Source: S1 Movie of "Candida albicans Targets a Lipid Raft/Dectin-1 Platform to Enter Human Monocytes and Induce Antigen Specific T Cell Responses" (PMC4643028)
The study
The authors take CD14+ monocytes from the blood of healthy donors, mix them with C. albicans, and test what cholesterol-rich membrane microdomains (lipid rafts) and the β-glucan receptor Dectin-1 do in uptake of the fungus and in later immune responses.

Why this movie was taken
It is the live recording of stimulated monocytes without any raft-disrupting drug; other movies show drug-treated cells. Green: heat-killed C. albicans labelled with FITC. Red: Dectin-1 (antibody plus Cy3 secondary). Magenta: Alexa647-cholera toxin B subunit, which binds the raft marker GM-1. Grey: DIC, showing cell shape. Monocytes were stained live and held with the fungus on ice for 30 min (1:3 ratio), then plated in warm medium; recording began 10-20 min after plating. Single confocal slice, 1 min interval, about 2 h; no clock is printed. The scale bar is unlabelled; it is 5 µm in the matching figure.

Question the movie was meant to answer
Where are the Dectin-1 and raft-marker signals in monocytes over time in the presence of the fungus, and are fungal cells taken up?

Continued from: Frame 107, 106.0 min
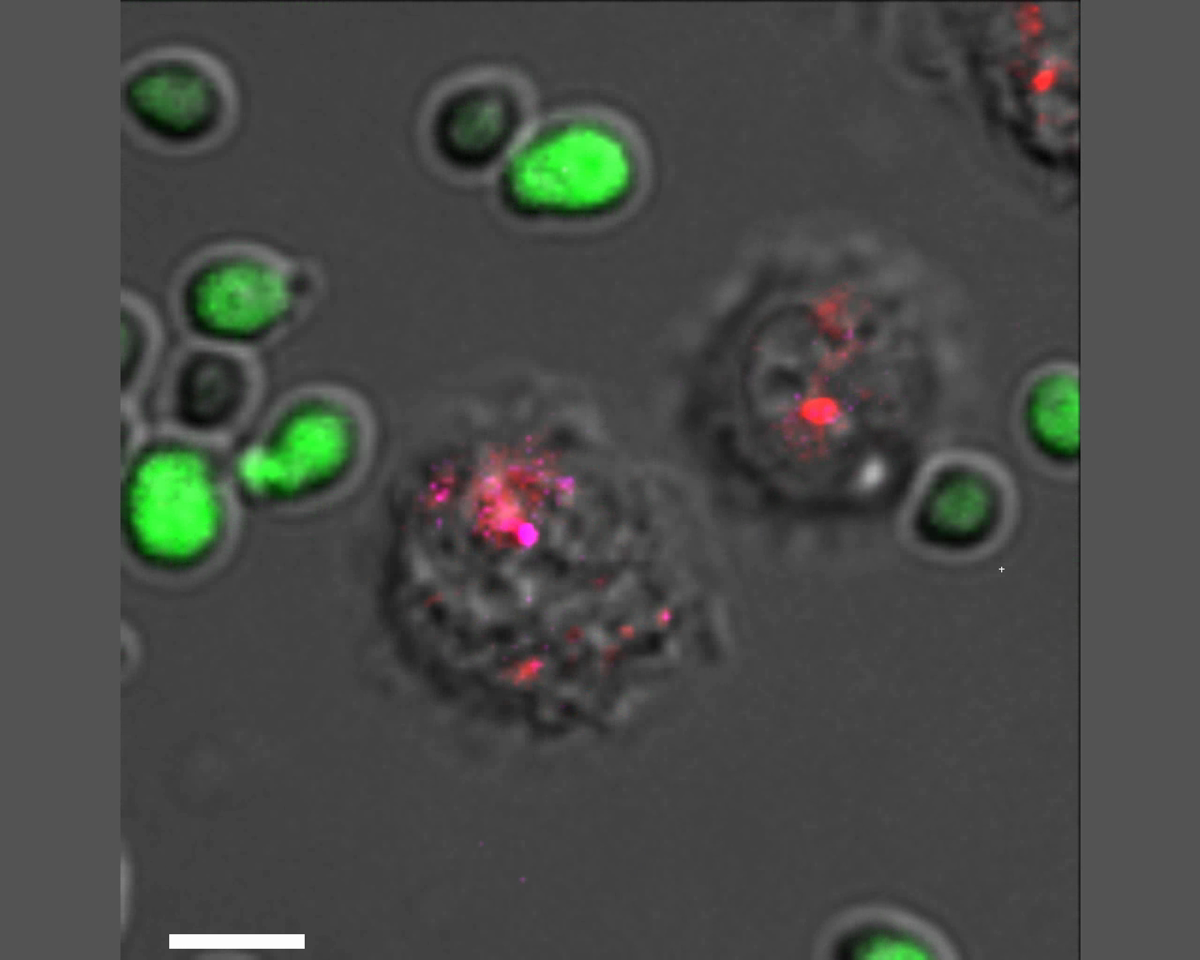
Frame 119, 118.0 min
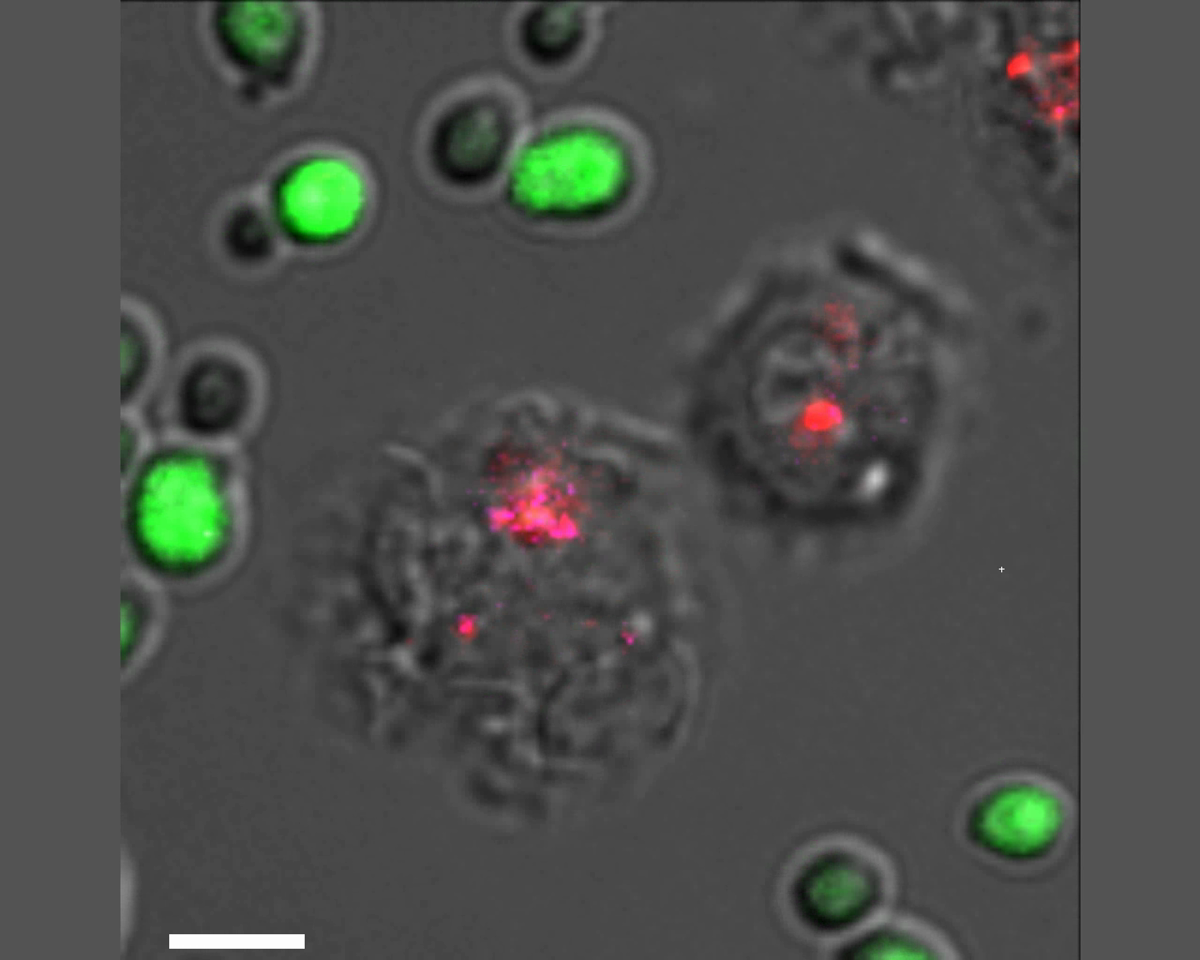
The central monocyte keeps one Dectin-1/GM-1 assembly that appears and fades from minute to minute. It is compact, bright and yeast-sized at 107, 110 and 112 minutes, with a GM-1-rich core, but speckled at 108–109 and 111. By 114 only faint puncta remain, and a mixed cluster returns by 115–118. As the neighbour's Dectin-1 patches hold steady throughout, the central cell's own changes of height and shape probably carry the assembly through the slice.

The two capture sites are no longer distinguishable. They may be adjoining phagosomes or a central endosome cluster fed by them; with FITC bleached, neither is proved. Compact GM-1 spots, including one on the far side at 113–116, suggest continuing endosome traffic.

The cell still probes for yeast. It sends thin processes toward a budding pair at 107 and toward a free yeast at 113, when a small Dectin-1/GM-1 cluster lies near their base, but captures neither; another yeast near its margin at 115–116 also escapes. A rounded, marker-free body about 2 µm across shows at one flank at 115–117 and could be a vacuole or a bleached yeast. The cell spreads into curled folds by 118, so its actin remains active. The yeast abutting the neighbour has moved off by 107. Across the movie, both markers accumulate mainly after two apparent uptakes, but this association does not show that rafts are required.

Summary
Monocytes probe with actin-driven ruffles, engulf yeast that they hold, and remodel receptor-bearing membrane around the catch. At 0 min Dectin-1 was already patchy and GM-1 sparse, with no visible yeast inside either full cell. The central monocyte wrapped a budding yeast at 6–7 min, with Dectin-1 clustered at the bud, and had it within its outline by 8. Dectin-1 covered the yeast by about 11–13 min and GM-1 followed, mixed in by 15 and rising to 25. The yeast's FITC dropped by more than half between 8 and 10 min, as expected if the phagosome acidified, yet its dim oval stayed visible under the markers for about an hour, while the assembly turned and changed shape. A second yeast made contact at 60 min, floated free, and was apparently engulfed at 65–67. A second mixed cluster formed there from 69 min over a yeast-sized round body. The two sites touched and parted at 85–91, then became one cluster that moved in and out of the slice and was still present at 118. A focus drift and bleaching dimmed both cells from about 92 min. The neighbour spread, blebbed at 51–53 min and recovered, but took up no visible yeast.

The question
The movie largely answers it for one cell. Dectin-1 and GM-1 begin as scattered, mostly small patches (0 min) and become concentrated together on the captured yeast (Dectin-1 by 11–13 min, GM-1 by 15–25), then also at a second site (69–84 min), with a shared cluster remaining at 118. Uptake is well supported at 6–8 min and 65–67 min, when yeast pass inside the cell outline. The first yeast remains inside the marker assembly afterwards as a dim FITC oval. A single slice cannot prove closure, though the rapid FITC loss favours a sealed, acid compartment. Later absence of FITC says little, because free yeast bleach too. Dectin-1 gathers at contact, whereas most GM-1 accumulation follows engulfment. Only one monocyte visibly fed. The paper's drug-treated companion movies show only small, scattered patches, with no yeast-sized assembly, but one field per treatment and side effects of the drugs mean this supports a need for rafts without proving it.

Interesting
1. Dectin-1 coated the first yeast within a few minutes, while GM-1 built up over 10–20 min and then focused at the end of the phagosome where the bud lay. Raft membrane may be delivered to, or sorted within, a phagosome already carrying the receptor. Confidence is moderate for the order, low for the bud link, since it rests on one yeast. Test with fast volumetric imaging of many budding and unbudded yeast, using endosome markers and non-crosslinking GM-1 probes.

2. FITC fell within minutes of both captures, well before free yeast faded. This may report phagosome acidification; in mouse macrophages, heat-killed C. albicans phagosomes acidify in about 2–4 min (PMC4324242). Confidence is moderate for the first capture, low for the second, where focus also changed. Test with a pH-insensitive second dye on the yeast and a proton-pump inhibitor.

3. The neighbour kept Dectin-1 clusters for long periods without visible uptake, even after yeast touched it. Clustering may be insufficient, or this monocyte may be less activated; labelling antibody may also cause it. Confidence is moderate for the observation, low for the cause. Test with Fab labelling, no-yeast controls and a Syk activity reporter.

